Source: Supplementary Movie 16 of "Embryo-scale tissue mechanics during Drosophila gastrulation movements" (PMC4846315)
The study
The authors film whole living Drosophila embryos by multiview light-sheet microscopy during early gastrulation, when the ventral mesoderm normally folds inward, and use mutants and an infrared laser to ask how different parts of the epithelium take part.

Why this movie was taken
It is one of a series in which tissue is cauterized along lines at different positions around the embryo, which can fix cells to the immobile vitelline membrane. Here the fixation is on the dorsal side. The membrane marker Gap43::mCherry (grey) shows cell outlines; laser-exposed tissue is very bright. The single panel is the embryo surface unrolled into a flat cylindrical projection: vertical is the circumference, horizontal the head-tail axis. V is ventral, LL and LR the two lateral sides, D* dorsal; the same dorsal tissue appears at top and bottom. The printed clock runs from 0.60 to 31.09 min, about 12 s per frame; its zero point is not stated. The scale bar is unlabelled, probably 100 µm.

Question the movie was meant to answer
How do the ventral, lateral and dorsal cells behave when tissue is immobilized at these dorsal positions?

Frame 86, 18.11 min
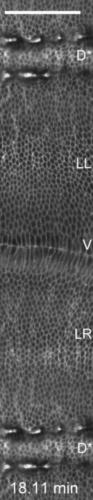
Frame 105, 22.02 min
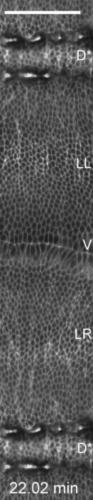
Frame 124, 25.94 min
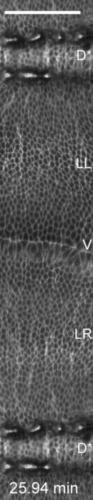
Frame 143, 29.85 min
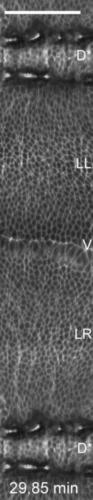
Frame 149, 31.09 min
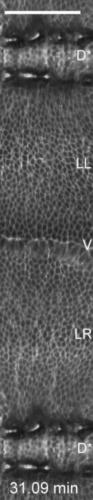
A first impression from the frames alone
Tissue appears to bridge a gap in the anchor line and may carry ventral pull into the enclosed dorsal strip. From about 20 min a brighter, tapering strand of Gap43::mCherry-labelled tissue points from the dorsal strip into the dark margin between the tilted fragment and the neighbouring dot-like fragment. It grows more distinct toward 25 min, when cells behind it look drawn out around the circumference. A solid anchor should shield the cells behind it from ventral pull. Force leaking through living tissue in the gaps would explain why cells between the lines still lengthen. The 'fixed' dorsal side may therefore act as a set of point anchors in a partly continuous sheet. The bridge itself is near the resolution limit, so continuity is inferred.

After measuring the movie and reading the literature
Pinned dorsal tissue stretches unevenly, gaps or not
In one fly embryo pinned along two lines on its back, a bright tongue of tissue does extend into a gap in one line, but no crossing is visible, and the pinned-in cells stretch no more behind the gaps than behind the neighbouring pins.

When the fly mesoderm folds inward, the flanks are drawn ventrally and the soft dorsal cells normally stretch. Here two burned lines pin the back of one embryo and enclose a strip of dorsal cells. The first reader proposed that living tissue in a gap of the right line leaks ventral pull into the strip.

The decisive tests, cutting the strand, unbroken lines, and a section through that gap, cannot be run on this file, so the cause remains untested. What can be measured speaks against a gap-specific leak.

The strand is real, in one of three late gaps. It brightens from about 73 to 105 grey levels, far above frame noise, and is recognisable by 15-16 min. No crossing is visible: brightness along it falls to the same low minimum as in neighbouring strand-free columns. The paper's section of this embryo shows pale spaces beside the burns, at an unstated head-tail position.

The stretch is real too. Two optical-flow methods, checked on synthetic shifts and stretches, agree. But none of three gaps stretched more than the directly adjacent anchored bin beyond the method's spread: 0.12-0.15 against 0.10-0.15 at the front, 0.41-0.50 against 0.44-0.47 at the strand, and 0.52-0.61 against 0.52-0.65 at the rear. Onset was matched. Two findings lean the other way: the strand gap stretched more than the rest of its neighbouring fragment (0.26-0.35), and a rough cell-shape measure rose somewhat more there.

Yielding anchors are my preferred account, only at about even odds. The fragment's end slid about 5 px while the dot stayed still, and the strand tip moved by a similar amount, not by the 30 px of the outer sheet. Toward the rear, where the left line faded, the strip's left edge moved instead. But visible anchor loss did not by itself predict strain: two front bins lacked a bright anchor on one side yet stretched least. Strain follows head-tail position almost perfectly (rho 0.93-0.94 across ten bins), so a position effect is a strong rival.

The source paper reports tearing, ventral pull, transient fixation and passive dorsal stretch, and a methods paper confirms that only burns at the vitelline interface immobilize cells. The paper's figures I viewed do not plot strain along the strip. Movies 14, 15 and 17 show no comparable strand (0 of 3).

What remains is a descriptive caution about one embryo: dorsal cells described as isolated stretched very unequally along the strip, for reasons these data cannot separate.

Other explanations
1. Head-tail position effect: forward flow and narrowing of dorsal tissue, or a stronger pull toward the posterior, independent of anchors; about 35%. For: strain-position correlation 0.93-0.94; strip cells behind x 44 move forward 2.5-8.4 px. Against: circumferential strain follows head-tail shortening only weakly (rho 0.47-0.55, p 0.10-0.17), though that shortening is measured noisily (last bin -0.13 or +0.31 by method); and it does not by itself explain why the moving edge switches sides.
2. Gap leak through a living bridge (first reader), about 10%. For: real strand in 1 of 3 gaps; more stretch behind it than behind x 30-36. Against: 0 of 3 gaps exceed the directly adjacent anchored bin; same onset; column as dark at its minimum as strand-free columns. A subsurface link is not excluded.
3. Strand as mere contrast, halo or burn residue, about 5%. For: dark halos round burns, early bright bars, a left-line dot at the same x. Against: it brightens while burn signal fades.
4. A generic bright circumferential streak, like those on the flanks here and in Movie 15 (by eye): untested.

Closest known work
PMC4846315 (source, opened) is nearest: same embryo, tearing, transient fixation, passive dorsal stretch. It describes the enclosed cells as isolated. PMC7005178 (opened, cauterization passages): only burns at the epithelium-vitelline interface immobilize cells; deeper burns leave cells free to move. PMC9081377 (opened, passages): basal burns are not anchored and move. Left as new: only a descriptive strain gradient along one enclosed strip, cause unresolved. PMC11081494 (keyword hits were references; abstract from search): mesoderm pulls the germband. PMC4636290 (no keyword match; abstract from search): head-tail deformation by posterior invagination, relevant to rival 1.

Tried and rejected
My first wording, that stretch is lowest where both anchors hold and highest where they fail, was too strong: anchor brightness by bin contradicts it in the front and at x 30-36. Gradient anisotropy, a cell-shape proxy, rises in the strand gap (0.22 at f95 to 0.57 at f140) more than behind the fragment (0.29 to 0.49 at f125, 0.41 at f140); this leans toward the first reader but is contaminated by burn bars and the D* label and is flat in the rear gap. Half-maximum strip edges were unstable. Upper dorsal copy rejected as a replicate. Individual cells, about 4-5 px wide, were not segmented.

